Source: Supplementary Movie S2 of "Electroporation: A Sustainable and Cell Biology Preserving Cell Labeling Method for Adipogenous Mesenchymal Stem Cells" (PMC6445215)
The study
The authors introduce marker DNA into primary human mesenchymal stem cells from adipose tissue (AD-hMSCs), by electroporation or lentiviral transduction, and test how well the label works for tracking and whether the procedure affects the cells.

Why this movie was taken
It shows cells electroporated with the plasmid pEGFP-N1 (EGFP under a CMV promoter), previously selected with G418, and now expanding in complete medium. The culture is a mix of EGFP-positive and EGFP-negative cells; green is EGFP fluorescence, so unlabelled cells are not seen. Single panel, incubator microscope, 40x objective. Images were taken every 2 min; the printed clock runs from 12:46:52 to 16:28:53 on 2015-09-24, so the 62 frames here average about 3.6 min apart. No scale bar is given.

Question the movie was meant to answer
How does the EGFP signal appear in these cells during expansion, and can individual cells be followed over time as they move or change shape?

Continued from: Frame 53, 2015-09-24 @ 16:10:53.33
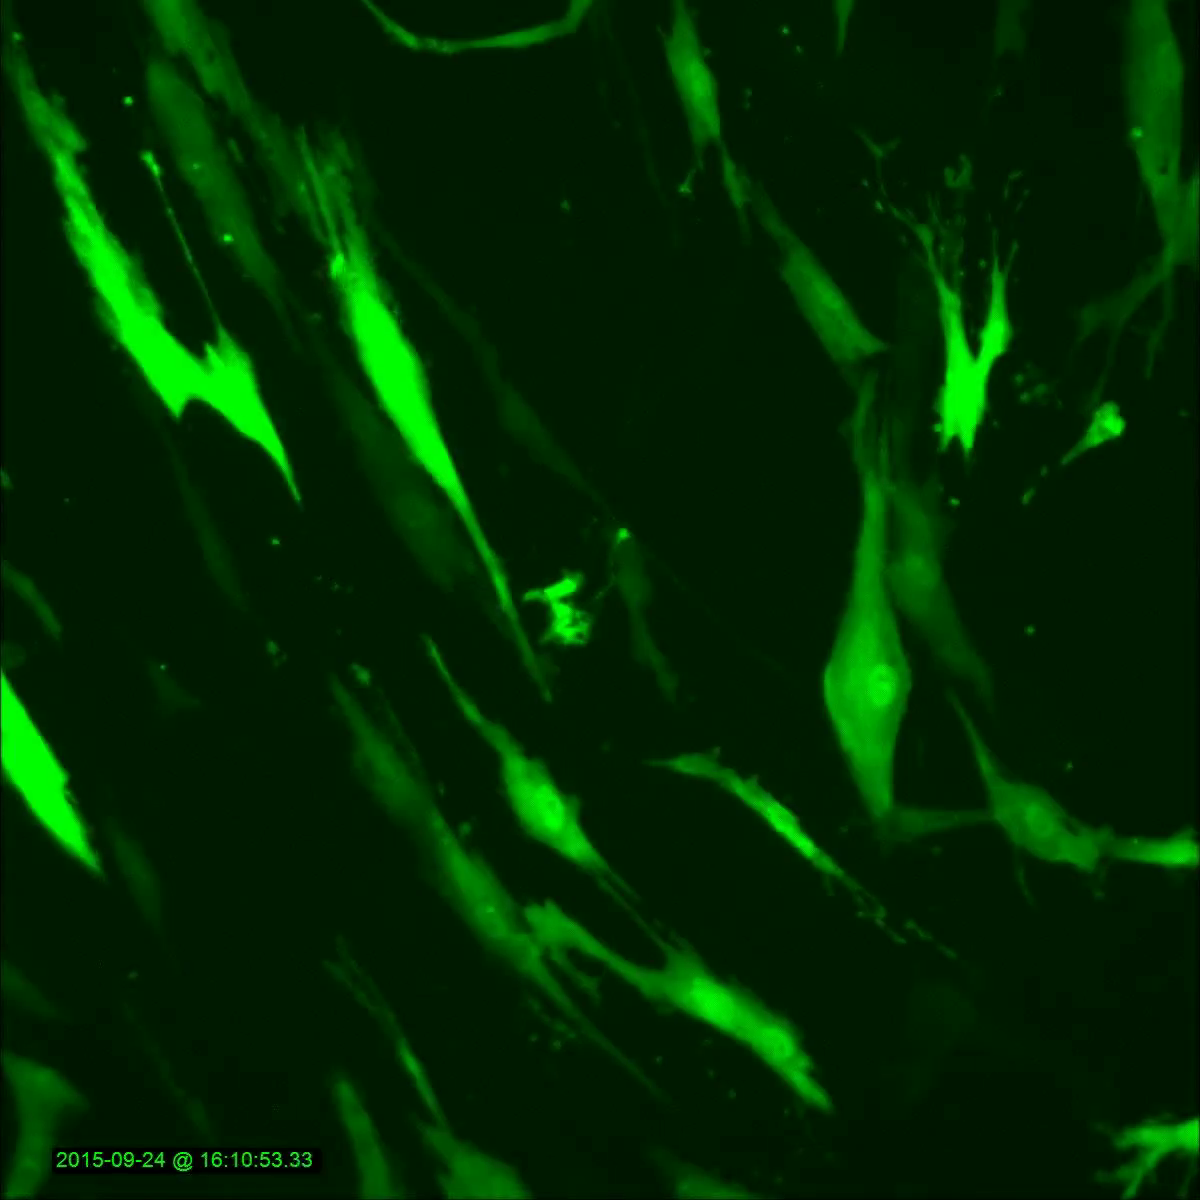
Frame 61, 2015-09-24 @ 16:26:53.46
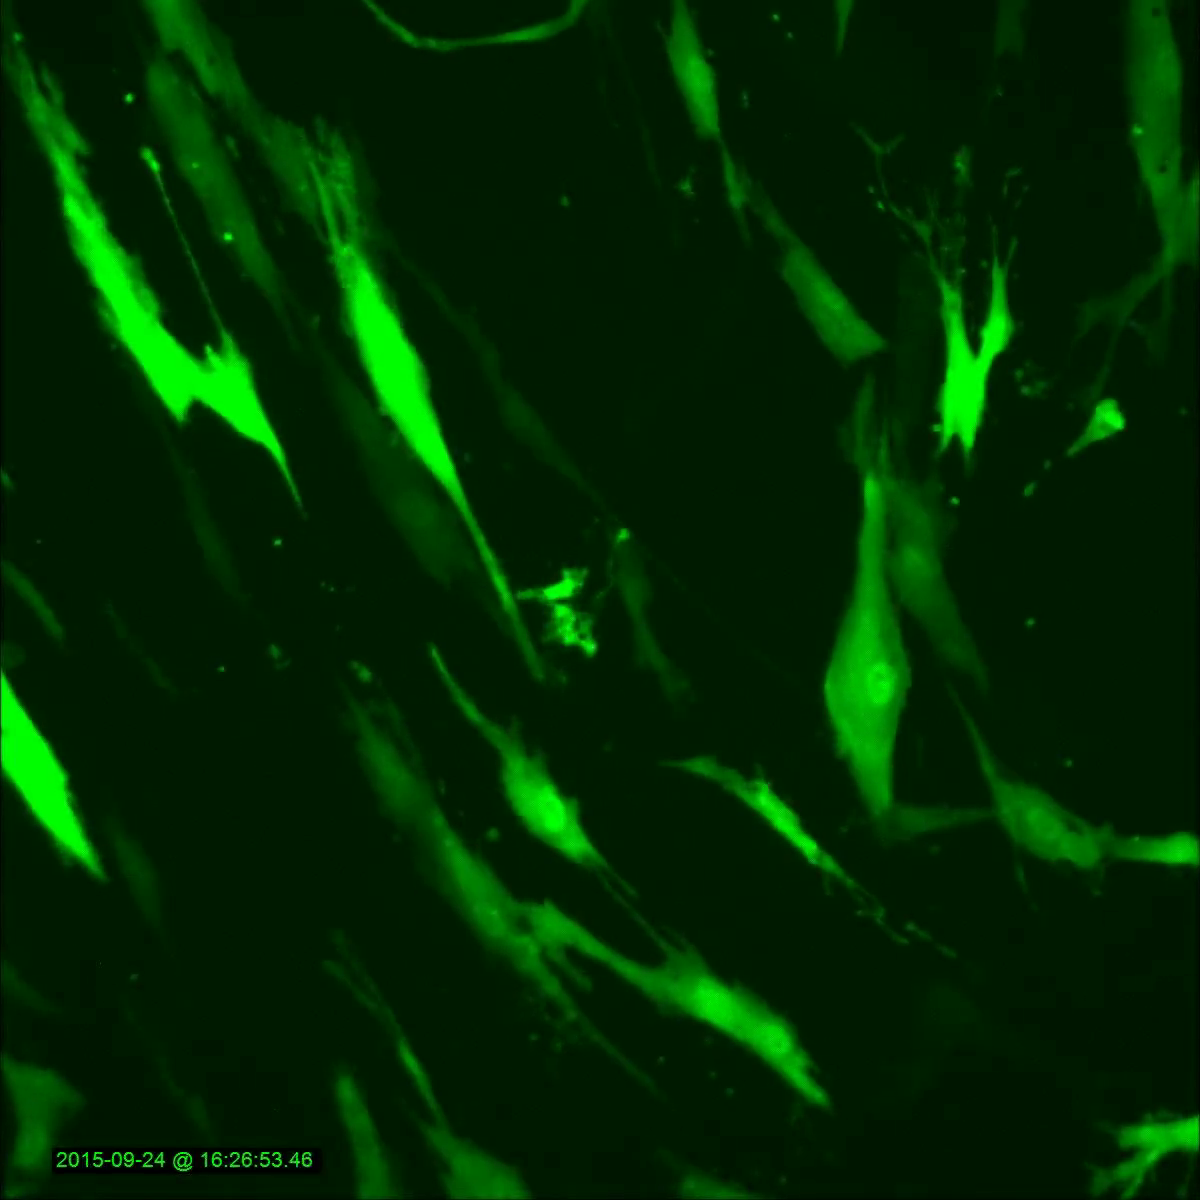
The cells return to slow, local remodelling, and most of the displacement seen across the long gap pauses over these 16 minutes. The lowest spindle keeps its upper process over the pale spindle with no measurable body shift, so its advance is probably intermittent. The central spindle is an exception: it draws in the end of its tail while its bright body edges on toward the tuft by about 1 to 2% of its length, so rear release probably still feeds slow travel. The bright knob at its upper neck breaks into small bumps and shrinks, consistent with transient blebbing. The curved spindle goes on drawing in the end it had already withdrawn, and the thin spindle beside the large right-hand cell withdraws its upper tip.

The bright left spindle and the one cut off at the left edge lengthen their lower tips slightly. The bright left spindle's thread and bead stay put, supporting an anchored retraction fibre.

The collapsed two-pronged cell lengthens the short prong it already bore toward the central spindle's tail, pushes out a rounded bright knob on the opposite side, and lets its two lobes separate further. This could be renewed protrusion or blebbing by a surviving cell, but continuing fragmentation is equally possible. EGFP stays steady in the intact cells, which remain traceable.

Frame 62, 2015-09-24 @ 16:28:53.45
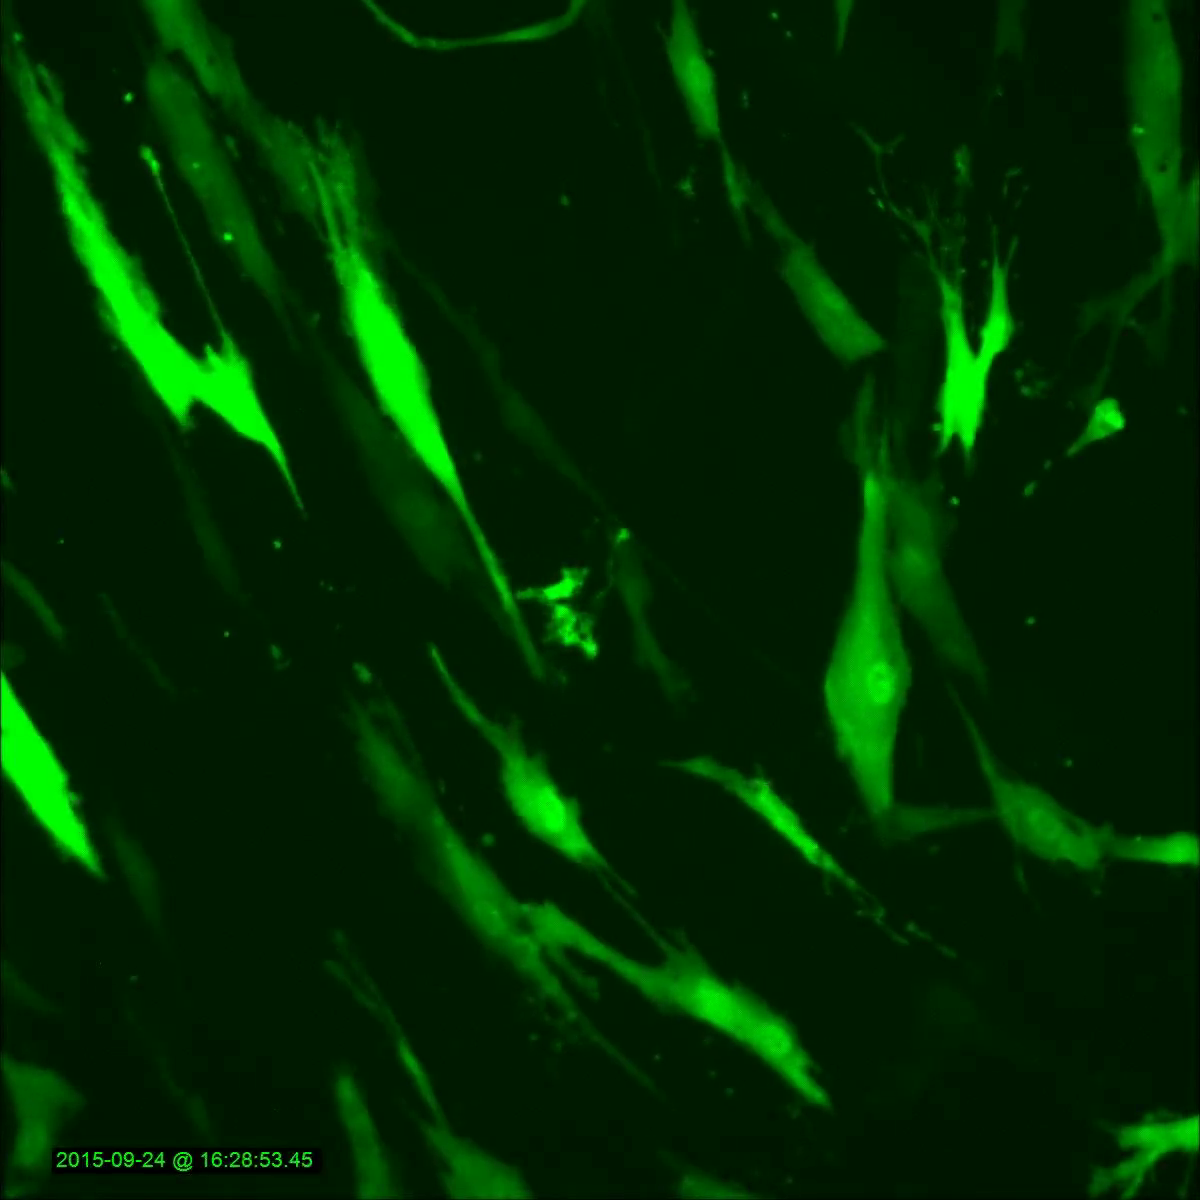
The cells do not visibly remodel over these last two minutes: bodies, processes and tufts all hold their places, as expected when adhesions turn over and bodies creep more slowly than this interval can show. The bright left spindle's thread and bead stay fixed, and the small frill on its lower shoulder changes too little to count as protrusion. The collapsed two-pronged cell keeps its two lobes and short prong, so whether it is recovering or fragmenting remains open. A few nearby specks shift while the cells do not, so these are probably loose debris or shed vesicles.

The EGFP pattern is unchanged, and every prominent cell can be matched. My earlier statements that EGFP was steady need a limit: the brightest cells look saturated, so only the dimmer ones can test that. Across the movie, the label supports following individuals and their shapes, but not measuring expression in the brightest cells or seeing unlabelled neighbours.

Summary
Fat-derived MSCs grip the substrate, probe with actin-driven protrusions and pull in ends by contraction. Cytoplasmic EGFP shows these shape changes, although the machinery itself is unlabelled. The 12:46 frame shows what is almost certainly another field, out of focus, so tracking starts at 12:48. Until 14:28 most cells extended and withdrew their ends with little body travel. From 13:20 to 14:28 the lowest spindle's tip turned from bulges, probably blebs, into spikes, and the central spindle's tuft extended before its body began to creep that way. In the left pair, strong EGFP spread along the pale cell from about 13:30, while the bright left spindle's own lobe shrank. After the unrecorded interval of 102 minutes, at 16:10, the lowest and central spindles had shifted toward their advancing ends and drawn in their rears, the curved spindle had withdrawn one end, and the left pair's bright EGFP lay mostly in the arm where the pale cell had been. A small two-pronged cell had collapsed. From 16:10 to 16:28 remodelling was mainly local, with slight further movement of the central spindle.

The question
The movie answers this partly. EGFP fills bodies and fine processes, and at the same settings it ranges from faint to saturated cells. Where an unsaturated cell kept its shape, such as the large right-hand spindle at its nucleus, brightness stayed within about a tenth, so no bleaching or loss of expression is evident over these hours; saturated cells cannot test this. Most prominent individuals can be followed from 12:48 to 14:28, through changes in tips, spikes and bulges; 13:04, 13:52 and 14:28 show this well. Matching across the gap to 16:10 and 16:28 is possible for many cells but less certain, especially where cells overlap or join. The lowest and central spindles are the clearest examples of movement. The 12:46 frame cannot be used for tracking. No division is visible, so the movie shows neither proliferation nor inheritance of EGFP, and it cannot reveal EGFP-negative neighbours.

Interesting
First, strong EGFP advanced along the pale cell while the bright left spindle shrank. The strongly labelled area in the pale cell grew about twelvefold from 13:04 to 14:28, while the spindle's own lobe lost roughly a quarter of its bright area by 14:28 and about two thirds by 16:10. The advancing zone kept a sharp border, which argues against free EGFP simply leaking in through fusion or a bridge, since it should even out within minutes. A bright cell moving its body along or over its neighbour, or one cell shifting cytoplasm between two lobes, fits better. I am confident of the opposite changes and unsure whether there are one or two cells. Two-colour co-culture, nuclear staining and photobleaching one lobe would separate these.

Second, the bright left spindle left a thread ending in a nearly fixed bead (already forming by 14:28, clear from 16:10 to 16:28). A retraction fibre is likely. A migrasome is only a guess: in other migrating cells these vesicles grow on the tips or intersections of such fibres and are held to the matrix by integrins (PMC5674152). TSPAN4 and integrin imaging, or electron microscopy, could test it.

Third, the small two-pronged body had collapsed by 16:10 into a mass with a short prong and a beaded thread to its old anchor. By 16:28 the prong had lengthened, a bright knob had grown on the other side and the lobes had parted. It may be a dying cell, a stressed survivor or a fragment without a nucleus. The collapse is clear; its cause is not. Nuclear, annexin V and caspase reporters, with unlabelled controls, would distinguish these.

